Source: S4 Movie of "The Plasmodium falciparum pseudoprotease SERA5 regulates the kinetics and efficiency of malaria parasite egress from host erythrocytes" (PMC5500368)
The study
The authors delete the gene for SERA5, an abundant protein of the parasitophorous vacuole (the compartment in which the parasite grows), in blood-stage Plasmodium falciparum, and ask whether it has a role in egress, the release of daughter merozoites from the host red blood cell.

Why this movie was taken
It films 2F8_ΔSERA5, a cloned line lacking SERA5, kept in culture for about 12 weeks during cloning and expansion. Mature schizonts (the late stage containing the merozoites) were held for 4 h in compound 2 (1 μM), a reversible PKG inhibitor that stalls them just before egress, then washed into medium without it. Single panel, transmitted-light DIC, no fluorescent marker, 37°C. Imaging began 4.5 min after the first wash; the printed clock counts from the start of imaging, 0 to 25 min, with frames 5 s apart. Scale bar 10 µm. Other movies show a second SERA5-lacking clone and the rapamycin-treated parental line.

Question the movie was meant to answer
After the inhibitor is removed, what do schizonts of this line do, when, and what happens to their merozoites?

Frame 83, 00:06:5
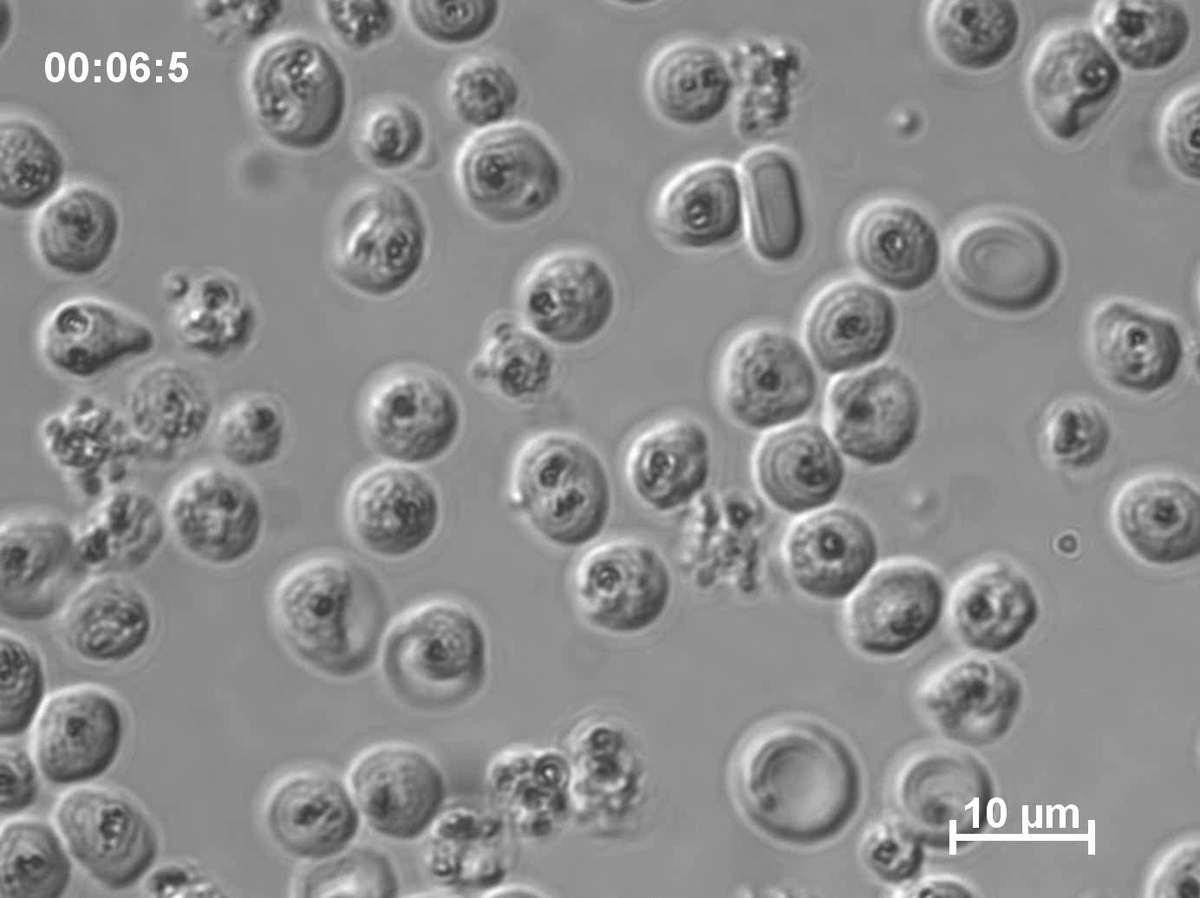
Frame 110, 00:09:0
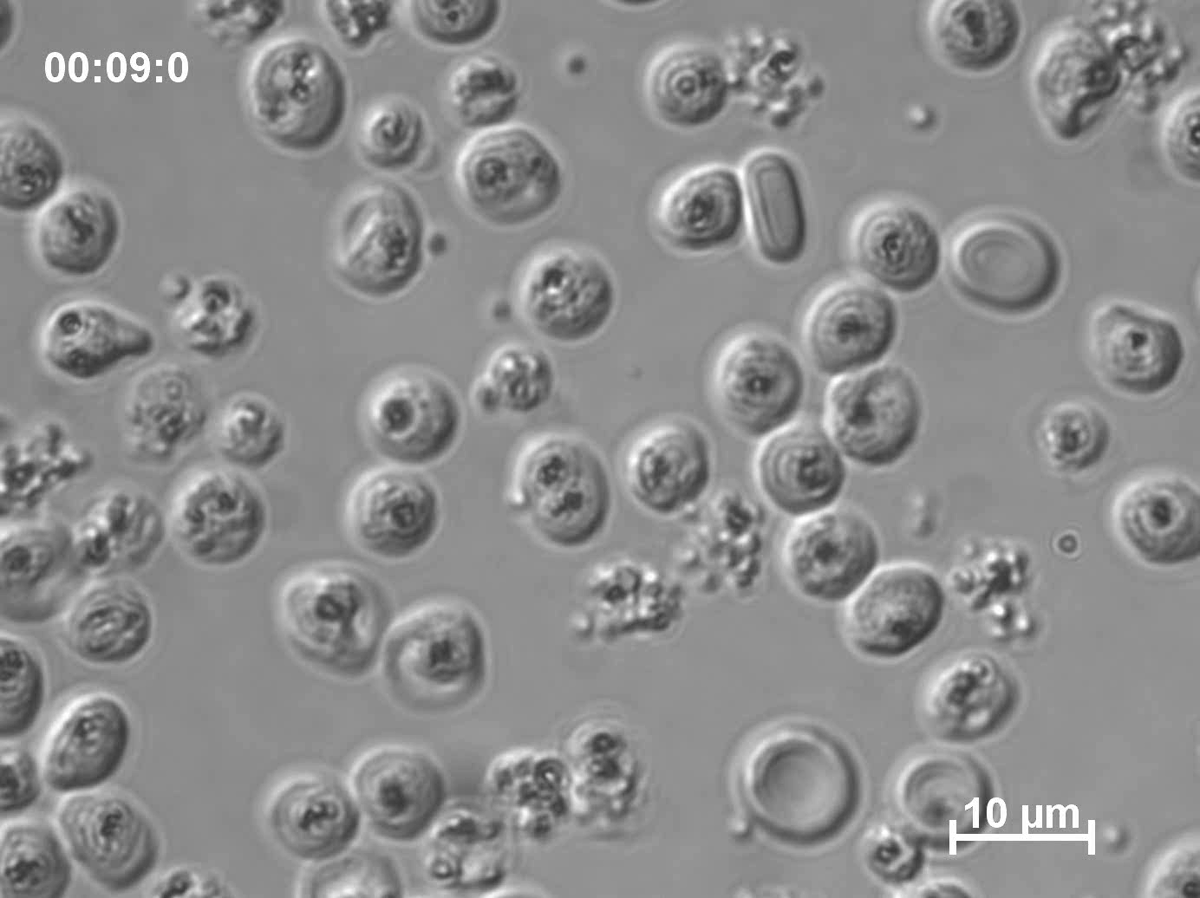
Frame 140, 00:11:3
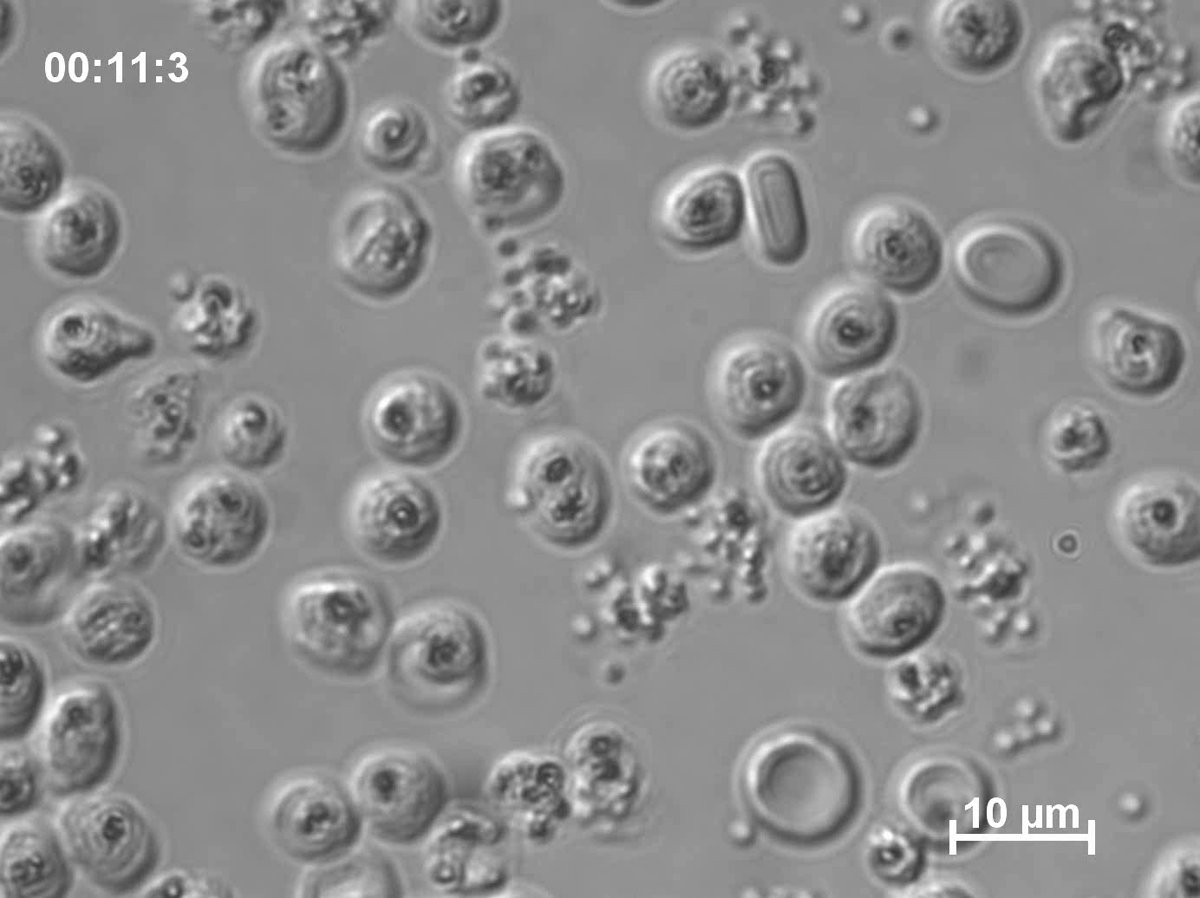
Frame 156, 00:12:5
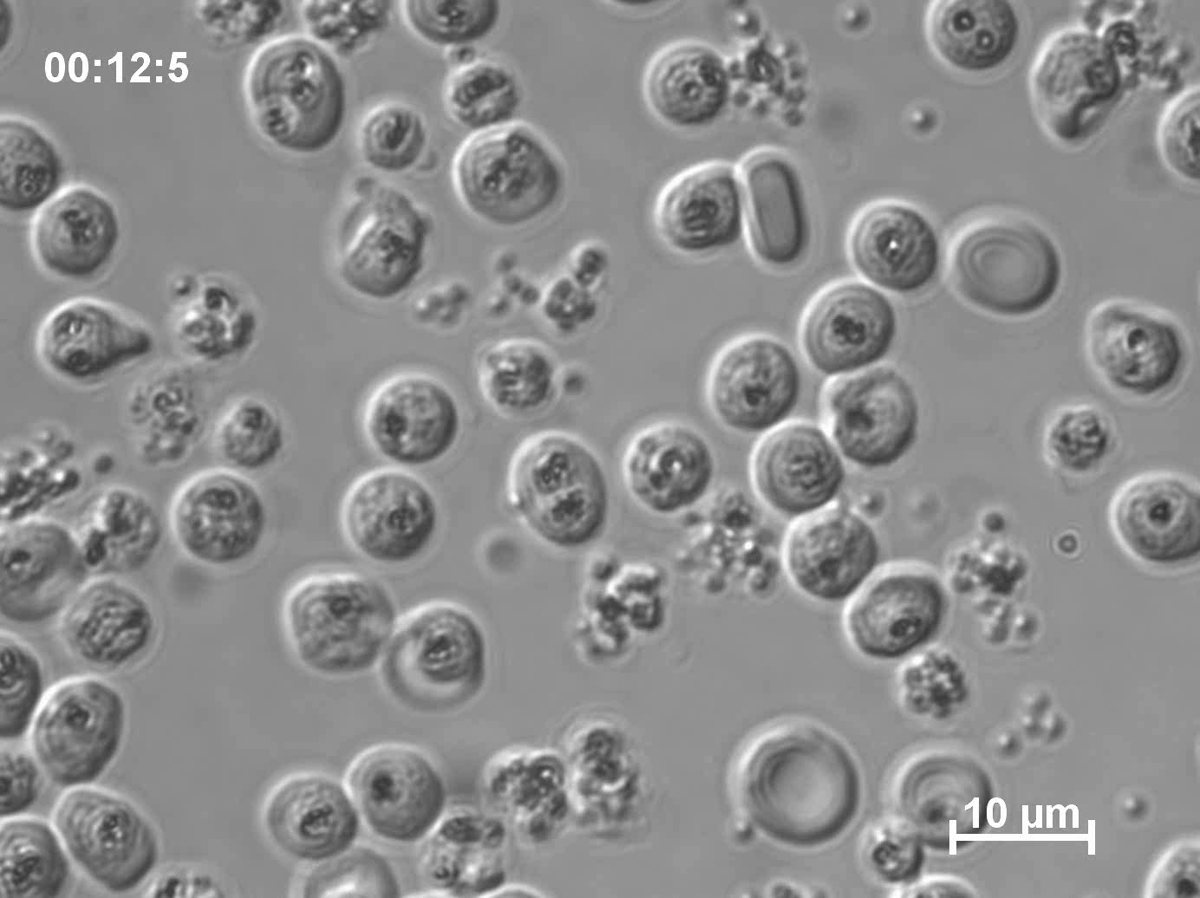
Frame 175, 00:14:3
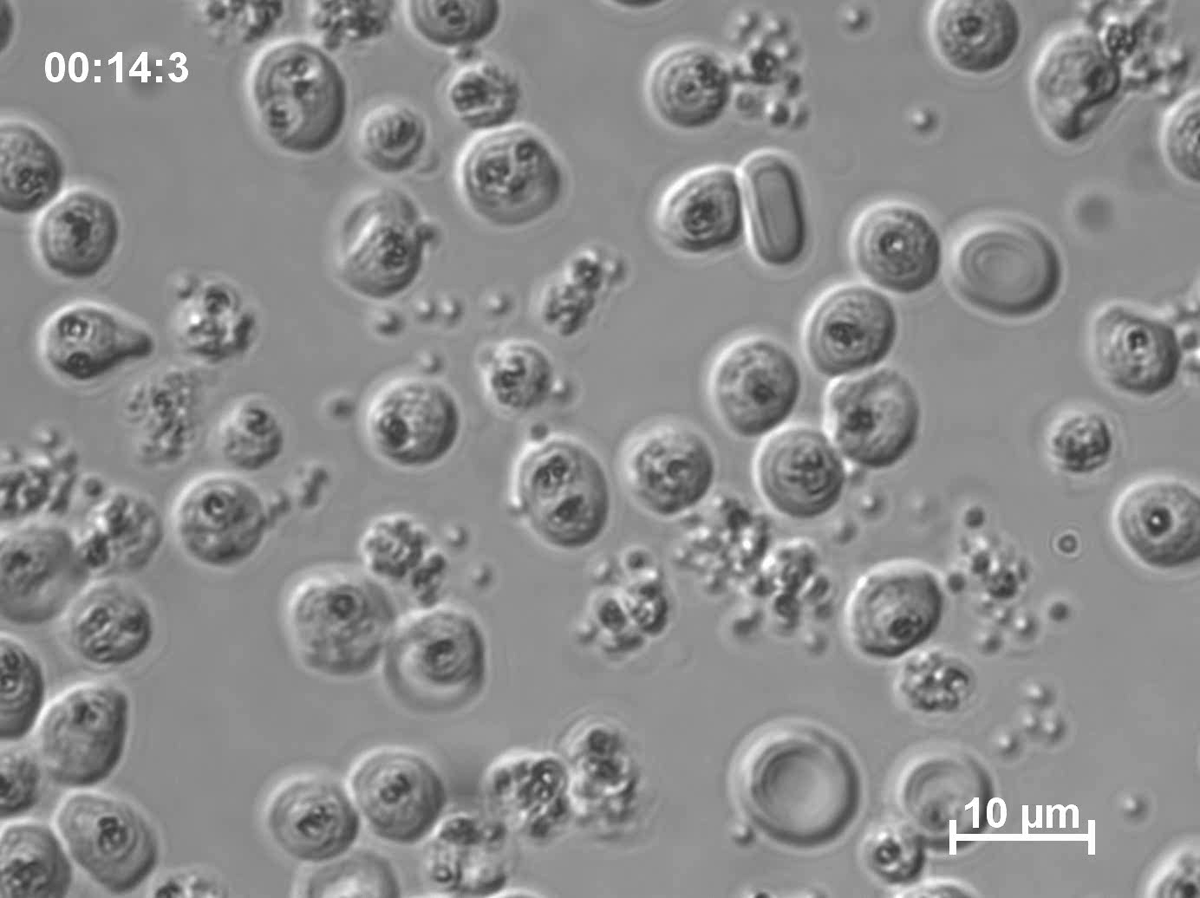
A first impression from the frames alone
The schizont with the longest churning interior gives the best merozoite dispersal. Frames: the cell is round by about frame 61. Its granular contents and pigment rearrange inside a continuous outline until about frame 289, and the outline is gone by frame 292. By frame 301 the merozoites are displaced and spaced, while earlier releases left clumps beside the haemozoin. Established knowledge: the vacuole membrane normally opens minutes before the red cell membrane, and SUB1 processes merozoite surface proteins in that period. Inference: without SERA5 the release of merozoite contacts may be slow rather than blocked, so early host rupture fixes a clump and late rupture allows scattering. Mechanical build-up during a long delay would also fit. This is one cell.

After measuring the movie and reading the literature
Long-churning schizont scatters, but churning is not needed
One malaria-infected red cell lacking SERA5, with two pigment bodies, stirred inside for about 19 minutes and then scattered its merozoites, but two other cells scattered about as widely after less stirring, and the few SERA5-positive cells measured scattered with almost none, so one cell does not show that stirring separates merozoites.

Two tests the claim needs could not be run: no vacuole membrane marker exists in this movie, and burst force was not measured. What follows is therefore about appearance.

The named cell behaves largely as described. A teardrop schizont rounds up by about frame 61, rearranges inside for about 19 minutes, and bursts between frames 291 and 292. Its internal motion is the most sustained of 31 cells. Its merozoites scatter, but it is not clearly the best: first of 12 ruptures at 20 s and third at 40 s, close to two other late cells that churned less. A group with pigment stays together at the end.

The proposed reason is not supported. The authors recognise vacuole rupture by sudden loss of DIC contrast with increased merozoite mobility. This cell has the mobility but keeps its contrast until it bursts. In the authors' phalloidin movie, host-membrane poration lowered contrast by about a quarter and the merozoites then hardly moved, but this is one E64-treated cell. The cell holds two separately moving pigment bodies, which suggests two parasites. Tumbling of schizonts inside a rounded red cell would explain the motion, and movement within the red cell is treated as ordinary viability by a later vacuole-marker study. Two of 18 cells that did not burst also churned strongly.

Across 12 ruptures, churn and spread are not significantly related (rho 0.38, or 0.19 without this cell). Evidence on the other side should be stated: cells with more churn left a smaller largest clump (rho -0.64, p=0.025), though this weakens to p=0.09 without this cell and several measures were tried. Rupture time tracks spread somewhat better (rho 0.57, p=0.051), yet two late cells clumped.

In the second null clone, none of 6 clear ruptures had comparable churn; of the two highest, one scattered and one clumped. In the SERA5-positive movie, 7 detected ruptures (1 ambiguous) scattered after churn of only 0.02-0.08, in a crowded field that inflates spread. Churn is thus not needed when SERA5 is present; whether it helps without SERA5 remains open. By eye, the three widest null releases were sideways jets, a conjecture about cause.

The source paper already links lag time to dispersal between genotypes, but does not compare single null cells in what I read. LCAT loss gives longer delays with clumping. What remains new is one cell and a weak trend.

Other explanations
1. First reader's: a long interval after vacuole opening completes slow release of merozoite contacts (about 8%). For: this cell; smaller largest clump with more churn (rho -0.64; p=0.09 without this cell); K (churn 0.30) broke into pieces, largest share 0.50 at 40 s, though its spread was only 3.0-3.7 um. Against: F (0.46) ended with 0.93 in its largest clump; no vacuole-opening signature here; detected SERA5-positive cells scatter with churn 0.02-0.08, although these have SERA5 and so do not directly test a null-only rule; the source text reports unchanged MSP1 processing.
2. Late rupture from any cause gives time for membrane modification, as in the authors' lag-phase model (about 18%). For: rupture time vs spread rho 0.57, p=0.051; a late S5 rupture (frame 277) scatters. Against: H (frame 190) and J (frame 229) are late and clumped, 2 of the 4 latest.
3. Residual SERA5-positive or revertant cell (about 2%). For: late and closer to normal. Against: cloned deletion line, incomplete dispersal.
4. Artefact of flow, focus or neighbours (about 2%). For: crowded field; foreign merozoites stick to the cell from about frame 180 and may inflate spread. Against: outline intact to 291 and release followed frame by frame.
5. Vacuole open but interval irrelevant, or two parasites simply giving a larger cloud, or other (about 15%).

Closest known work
NEAREST: PMC5500368 (source, opened). Same: longer lag linked to better dispersal, and the DIC signs. Different: compares populations, not single null cells; blames membrane remnants, not merozoite contacts.
PMC13183284 (opened, passages): with a vacuole membrane marker in lines not lacking SERA5, rounding to vacuole rupture about 54 s and vacuole rupture to egress about 446 s; takes movement of the schizont within the red cell and of haemozoin as signs of viability. Different: no dispersal comparison in passages read. Its 7 min post-rupture interval also means an open vacuole for minutes is normal.
PMC10325081 (opened, passages): LCAT-null schizonts have longer delays between egress steps yet clumped release. Different mutant, so only a caution.
PMC4608996 (opened, passage): moving merozoites proposed to help break the cytoskeleton through MSP1.
Searches on multiply infected egress and elastic dispersal gave nothing closer.
LEFT AS NEW: one cell with about 19 min of churn before a fairly scattered release in a null line, and a weak 12-cell trend of churn with clump size. No mechanism.

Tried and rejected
Drift, duplicate frames and focus as the source of churn. A churn measure without contrast normalisation, replaced by a check. Rupture time alone, because H and J are late and clumped, though it remains the stronger correlate of spread. Churn as a vacuole-opening readout, with 1 E64-treated cell only.
Limits: L was excluded from spread scoring because it lies at the frame edge. Automated detection in S5 and S3 missed events; the S3 filter kept 8, of which number 5 is early settling and was dropped, and number 6 is ambiguous; some S3 rupture frames are off by a few frames. S3 is crowded late, so spread there is inflated by neighbours' merozoites, and requiring a sharp shading drop may favour quiet cells. S5 dispersal was judged by eye. S1 was not scored.

